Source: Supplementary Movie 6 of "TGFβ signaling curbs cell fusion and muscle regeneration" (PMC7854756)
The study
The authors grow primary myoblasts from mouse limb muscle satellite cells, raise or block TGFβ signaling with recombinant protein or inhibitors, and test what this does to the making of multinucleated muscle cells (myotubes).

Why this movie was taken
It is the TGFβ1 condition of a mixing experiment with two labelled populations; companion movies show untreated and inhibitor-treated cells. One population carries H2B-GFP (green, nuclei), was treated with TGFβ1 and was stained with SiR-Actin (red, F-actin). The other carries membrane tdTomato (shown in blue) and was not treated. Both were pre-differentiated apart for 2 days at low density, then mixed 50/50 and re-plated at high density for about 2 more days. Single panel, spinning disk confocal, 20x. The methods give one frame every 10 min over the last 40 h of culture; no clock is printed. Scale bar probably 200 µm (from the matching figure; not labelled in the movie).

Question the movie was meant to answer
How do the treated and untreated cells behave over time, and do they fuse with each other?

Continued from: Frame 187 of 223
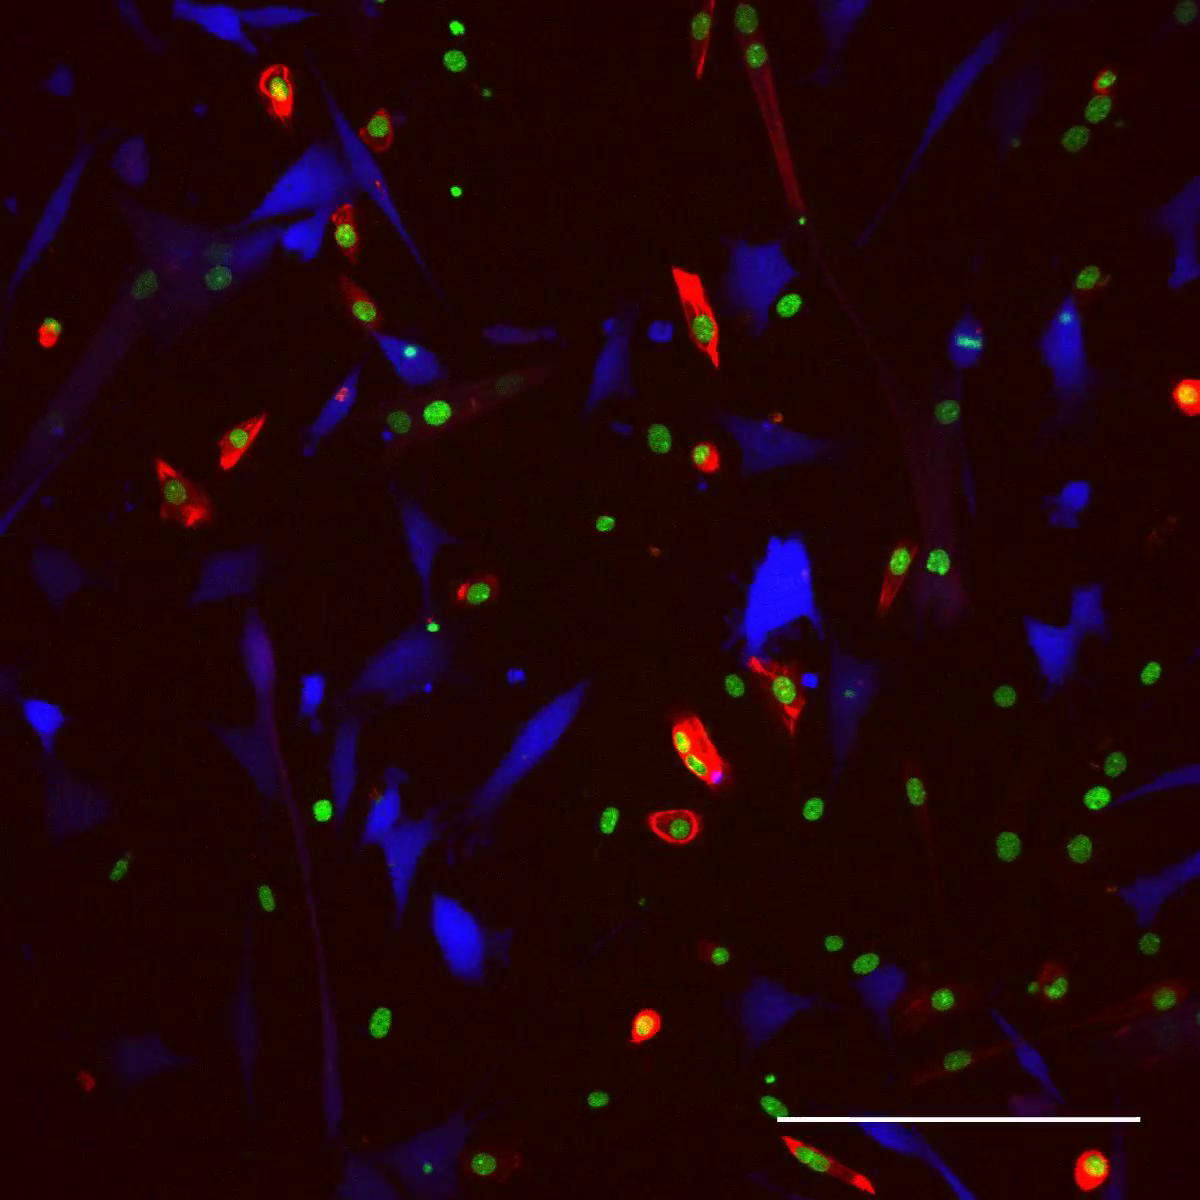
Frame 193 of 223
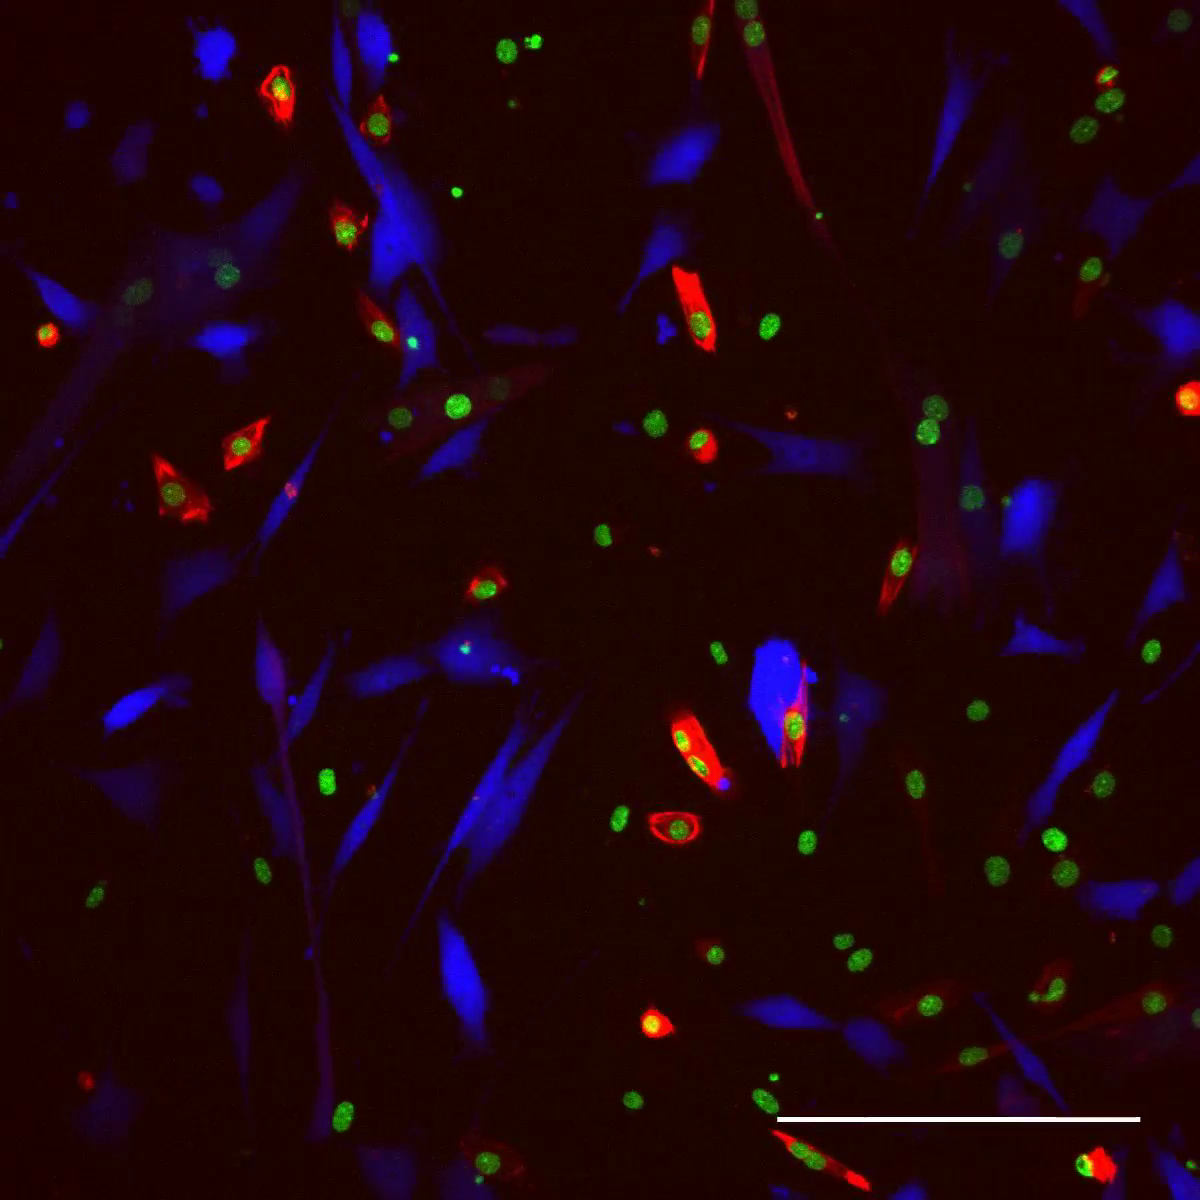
The mixed cell completes mitosis, splitting its label between two daughters. Its metaphase plate separates within about 10 minutes, and within an hour the daughters re-spread as dim tdTomato spindles about 140 µm apart, each with one dim H2B-GFP nucleus. Two nuclei sharing one division apparatus would probably give tetraploid daughters, though DNA content is not visible. Cells with both labels and one nucleus can therefore arise by division of a mixed cell, so counting them would overstate fusion events.

Beside them, the newly fused myotube gathers its nuclei. The brighter nucleus travels roughly 70 µm back up from the foot, mostly in the last 30 minutes, to its dimmer neighbour while the foot stays put. A reversal within one body favours motor-driven transport in shared cytoplasm over migration of a separate cell. The tdTomato brought by the untreated partner is now thin and spread along the whole body.

The central mixed group holds still as an untreated spindle settles alongside. The large untreated cell climbs onto an actin-rich treated cell, but their labels remain distinct. Near the lower-right corner, a rounded treated cell's nucleus becomes displaced from its actin, probably dying.

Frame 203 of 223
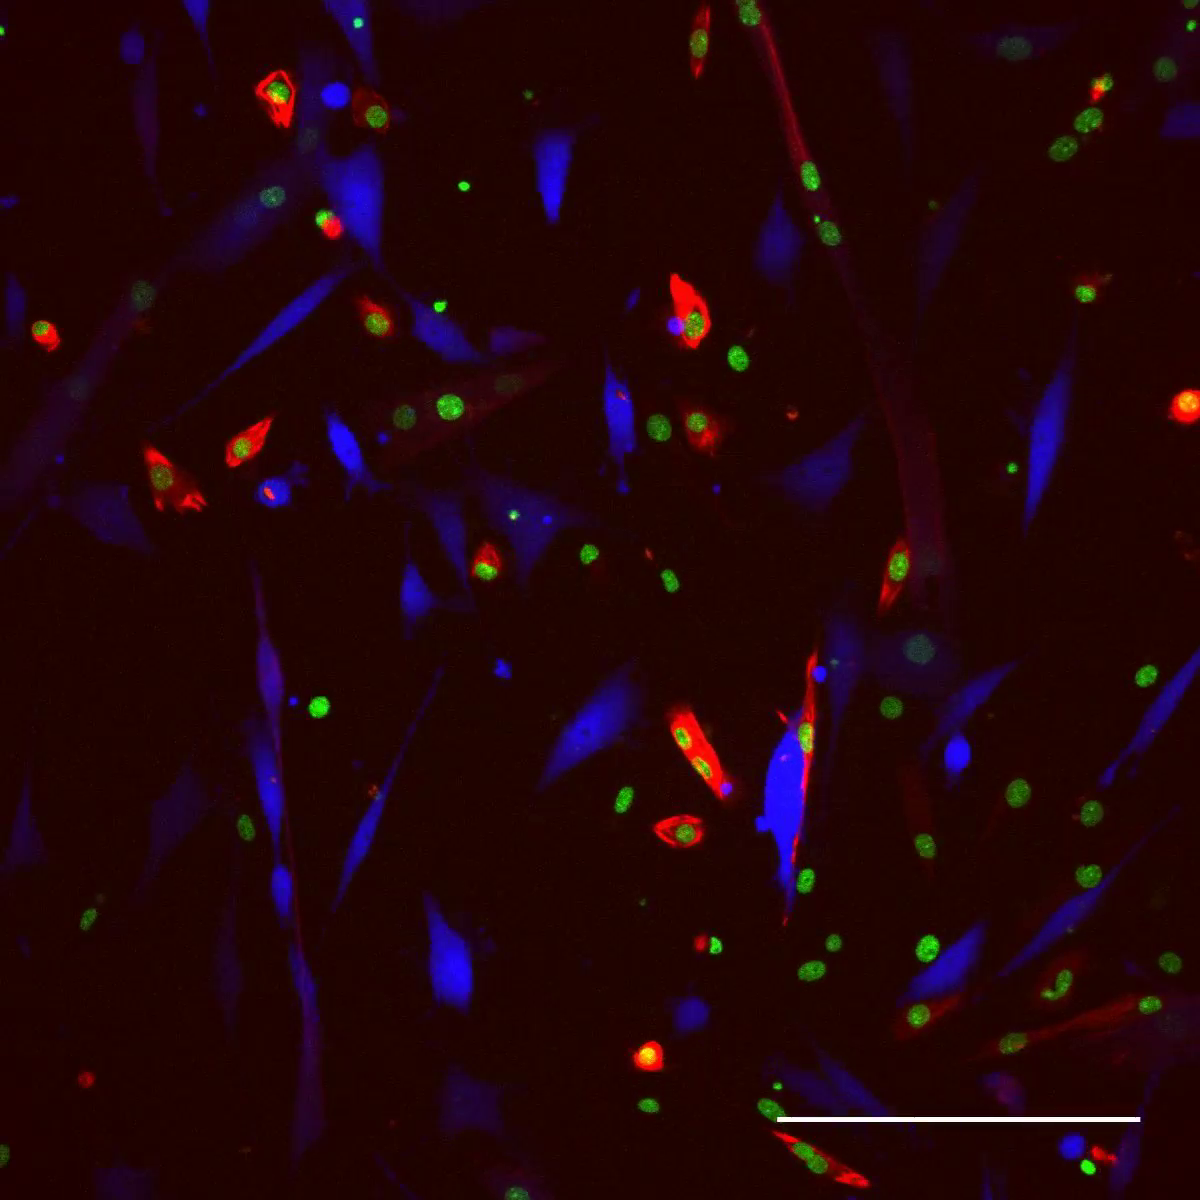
The upper-right myotube now moves its nuclei through one long cytoplasm. Its two lower H2B-GFP nuclei travel roughly 130 µm up the SiR-Actin strand, fairly steadily over the whole interval, while its foot stays put and the body between foot and upper nuclei becomes continuous over about 350 µm. Motors on microtubules probably pull them. Faint tdTomato now follows the strand along its length, as expected once the untreated partner's membrane has spread through the fused cell. In the foot, where that partner had no detectable H2B-GFP before the merger, a faint nucleus begins to show. It is probably the untreated nucleus importing H2B-GFP made in the shared cytoplasm.

In the upper-left mixed body, two dim nuclei advance and spread apart, while two more lie along its lower part; this could be one four-nucleus myotube or overlapping cells.

The large untreated cell and its treated neighbour elongate side by side, the treated one nearly threefold, but their labels stay distinct. The central mixed group holds still as its untreated neighbour leaves. Some treated cells look to be dying, their compact H2B-GFP displaced from shrunken actin.

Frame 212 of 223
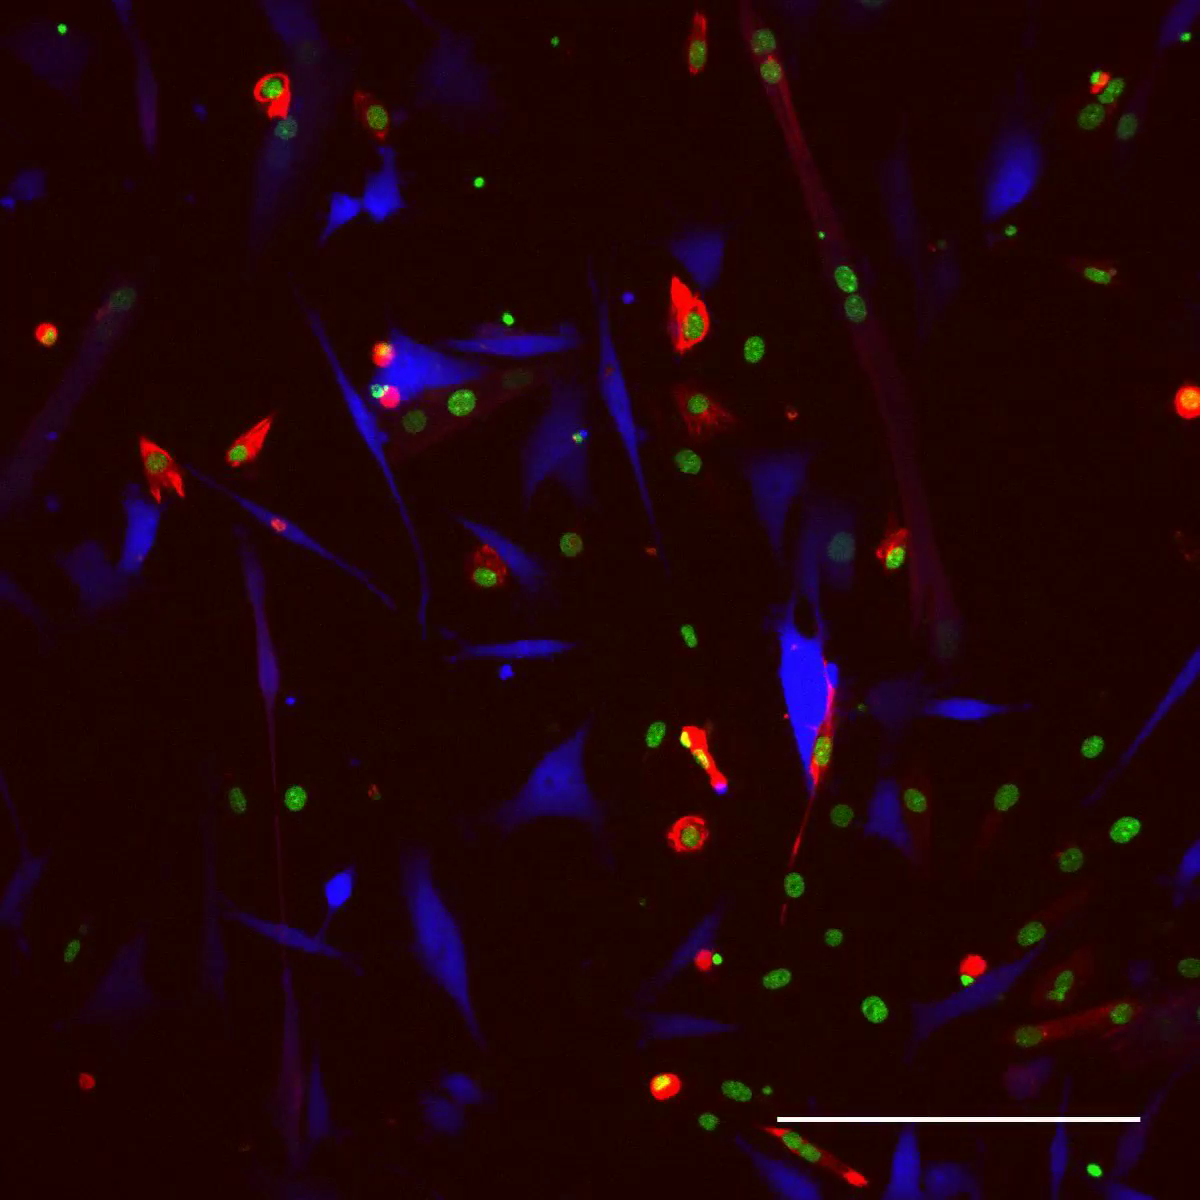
The upper-right myotube now reverses its nuclear traffic. Its middle pair of treated nuclei moves 45–60 µm back toward the foot, fairly steadily, while the upper nuclei and the dim H2B-GFP nucleus in the tdTomato-bearing foot shift the same way. Coordinated movement suits one shared cytoplasm, with microtubule motors able to pull either way. The foot nucleus has become a clear, though still weak, H2B-GFP nucleus, several times its level soon after the merger. Since it lies where the untreated partner sat, it is probably that partner's nucleus filling with H2B-GFP made in the syncytium; a change of focus could add to this.

The upper-left body was not one four-nucleus myotube: its upper two nuclei withdraw 40–50 µm with their own cytoplasm, opening a gap from the lower part.

Treated cells continue to die. The compact binucleate cell collapses within about 20 minutes, its H2B-GFP condensing, probably by apoptosis, without having mixed. An untreated cell crawls roughly 100 µm carrying one treated corpse, meets another shrinking treated cell and keeps both remains, probably attached or being engulfed.

The large untreated cell slides past its treated neighbour, leaving that nucleus behind, so their contact remained adhesion.

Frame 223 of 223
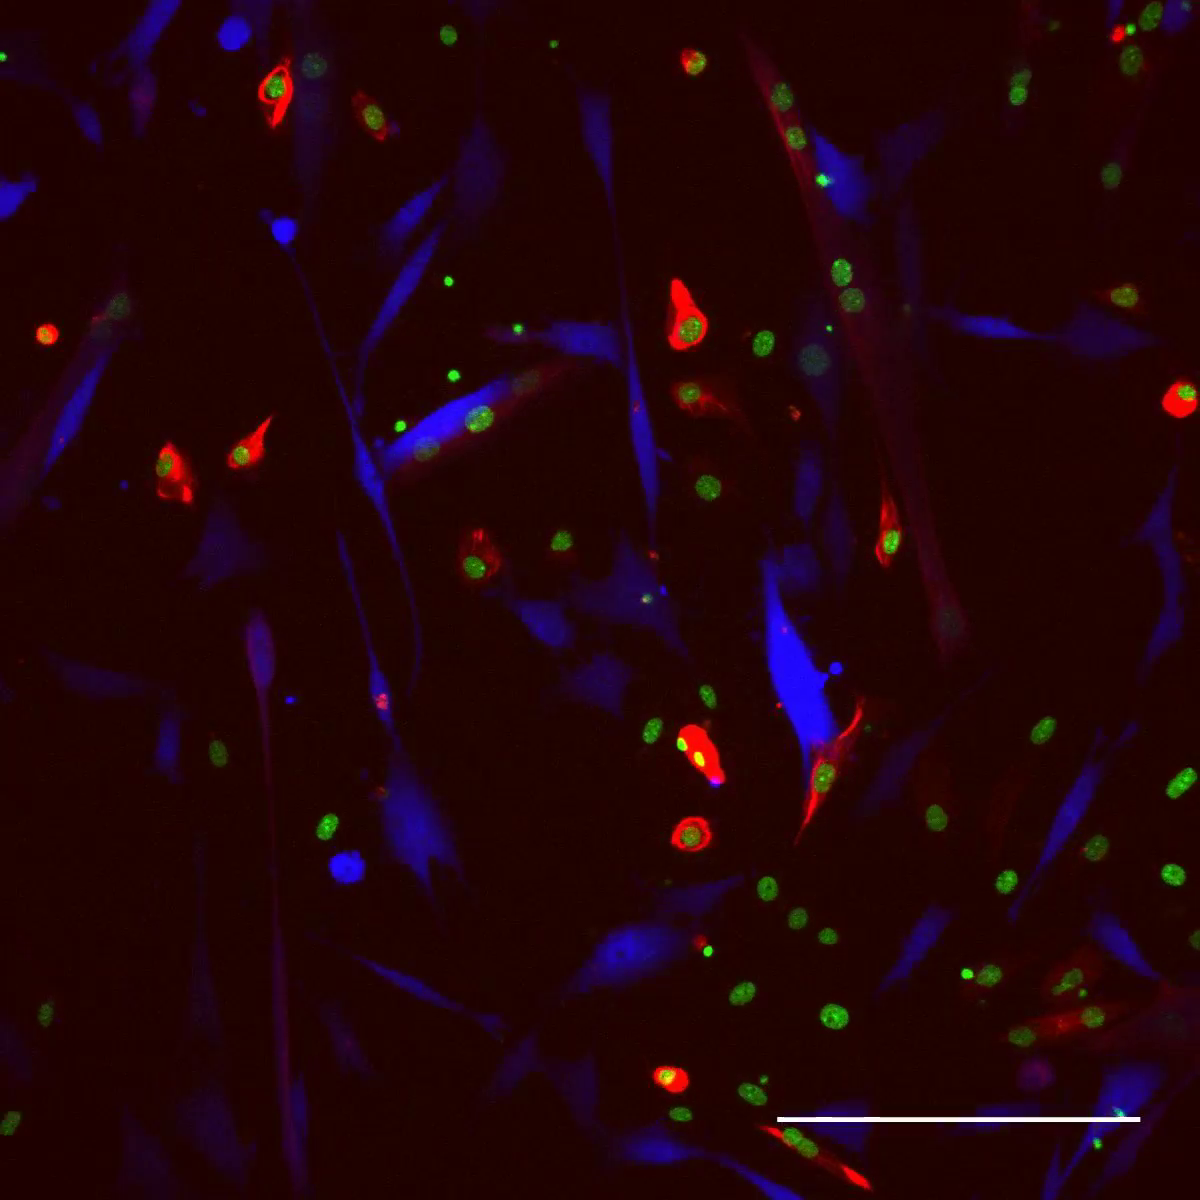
The upper-right myotube regathers its nuclei from the top. Its upper pair moves about 30–40 µm toward the foot while the middle pair nearly stalls, narrowing the gap between them from roughly 120 to 80 µm. The upper tip tapers into view, so cell retraction may add to motor-driven transport. The foot keeps its faint H2B-GFP nucleus, and thin tdTomato runs along the whole body, the lasting mark of its untreated partner.

The untreated cell that was carrying corpses stretches along the central mixed group, but its strong tdTomato stays sharply confined, so this is alignment rather than proven fusion. The corpses' SiR-Actin signal disappears while compact H2B-GFP bodies remain beside the cell, favouring attachment and shedding over complete engulfment. Another untreated cell rounds up, re-spreads and crawls about 110 µm, keeping its actin fragment.

The large untreated cell and its treated partner still touch without visible mixing. The movie ends with a few mixed syncytia among many separate cells: TGFβ1-treated cells can fuse with untreated ones, but most contacts stay adhesive. Whether TGFβ1 limits fusion needs counts against the companion movies.

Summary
Muscle precursors normally crawl, align and adhere before Myomaker and Myomerger merge their membranes. In this culture, the early steps are common and stable merger is rare, but it happens. At the start (frame 3), TGFβ1-treated cells are mostly compact. Untreated cells spread into spindles within about 3 h (frame 21), while treated cells begin elongating around 5 h (frame 32). Untreated cells then line up, slide along one another and separate, so much apparent joining is reversible adhesion.

From about 17 h, mixed cells appear. A binucleate one crawls in already formed (frame 104) and divides at about 31–32 h (frames 187–193). In the centre, a treated cell acquires tdTomato within 10 minutes (frames 112–113) and later merges with a treated neighbour (frames 149–152). On the right, a compact untreated cell loses tdTomato in two sudden steps into a treated cell and then a treated strand (frames 173–174 and 181–182). That myotube then shifts its nuclei along its length, probably by microtubule motors (frames 186–223). Throughout, some treated cells die, and untreated cells carry compact H2B-GFP bodies, probably corpses.

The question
The movie shows that treated and untreated cells meet repeatedly, that most contacts end with labels and nuclei still separate (frames 94–111, 157–173, 212), and that some do fuse. The best evidence is tdTomato redistributing within one 10-minute step, then staying with the joined body as nuclei move through it (frames 173–203); the central group is a second case, and the upper-left cell a probable third (frames 178–180). The right-side binucleate cell adds shared mitosis.

Untreated cells spread earlier and elongate more. Much of this may not be due to TGFβ1: in the companion control, untreated SiR-Actin cells also start mostly compact, though somewhat less so, and their nuclei move no faster. By eye, the control and inhibitor fields end with more long multinucleated bodies, but these are single fields, so whether TGFβ1 reduces fusion needs counts.

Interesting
First, a mixed binucleate cell appears to condense both nuclei onto one metaphase plate and divide (frames 186–193). Fusion may sometimes precede cell-cycle exit, giving mononucleate, probably tetraploid daughters carrying both labels. I am fairly confident of the division, less so of its origin. A DNA-content measurement, EdU and myogenin staining, and Myomaker-deficient cells would test it.

Second, after the right-hand fusion a nucleus appears in the former untreated cell, its H2B-GFP rising from background to a weak but clear level over several hours (frames 175–211). This fits an untreated nucleus importing H2B-GFP made in shared cytoplasm, and may explain other faint nuclei in mixed bodies. Confidence is moderate, because focus may contribute. Labelling untreated nuclei with a second histone tag would settle it.

Third, untreated cells transport compact H2B-GFP bodies, sometimes with actin fragments (frames 82–223). Myoblasts may engulf or drag dying neighbours, which could affect fusion and inflate mixed-cell counts. I am confident of the association, not of engulfment. Annexin V, caspase and pH-sensitive reporters with z-stacks would distinguish these.

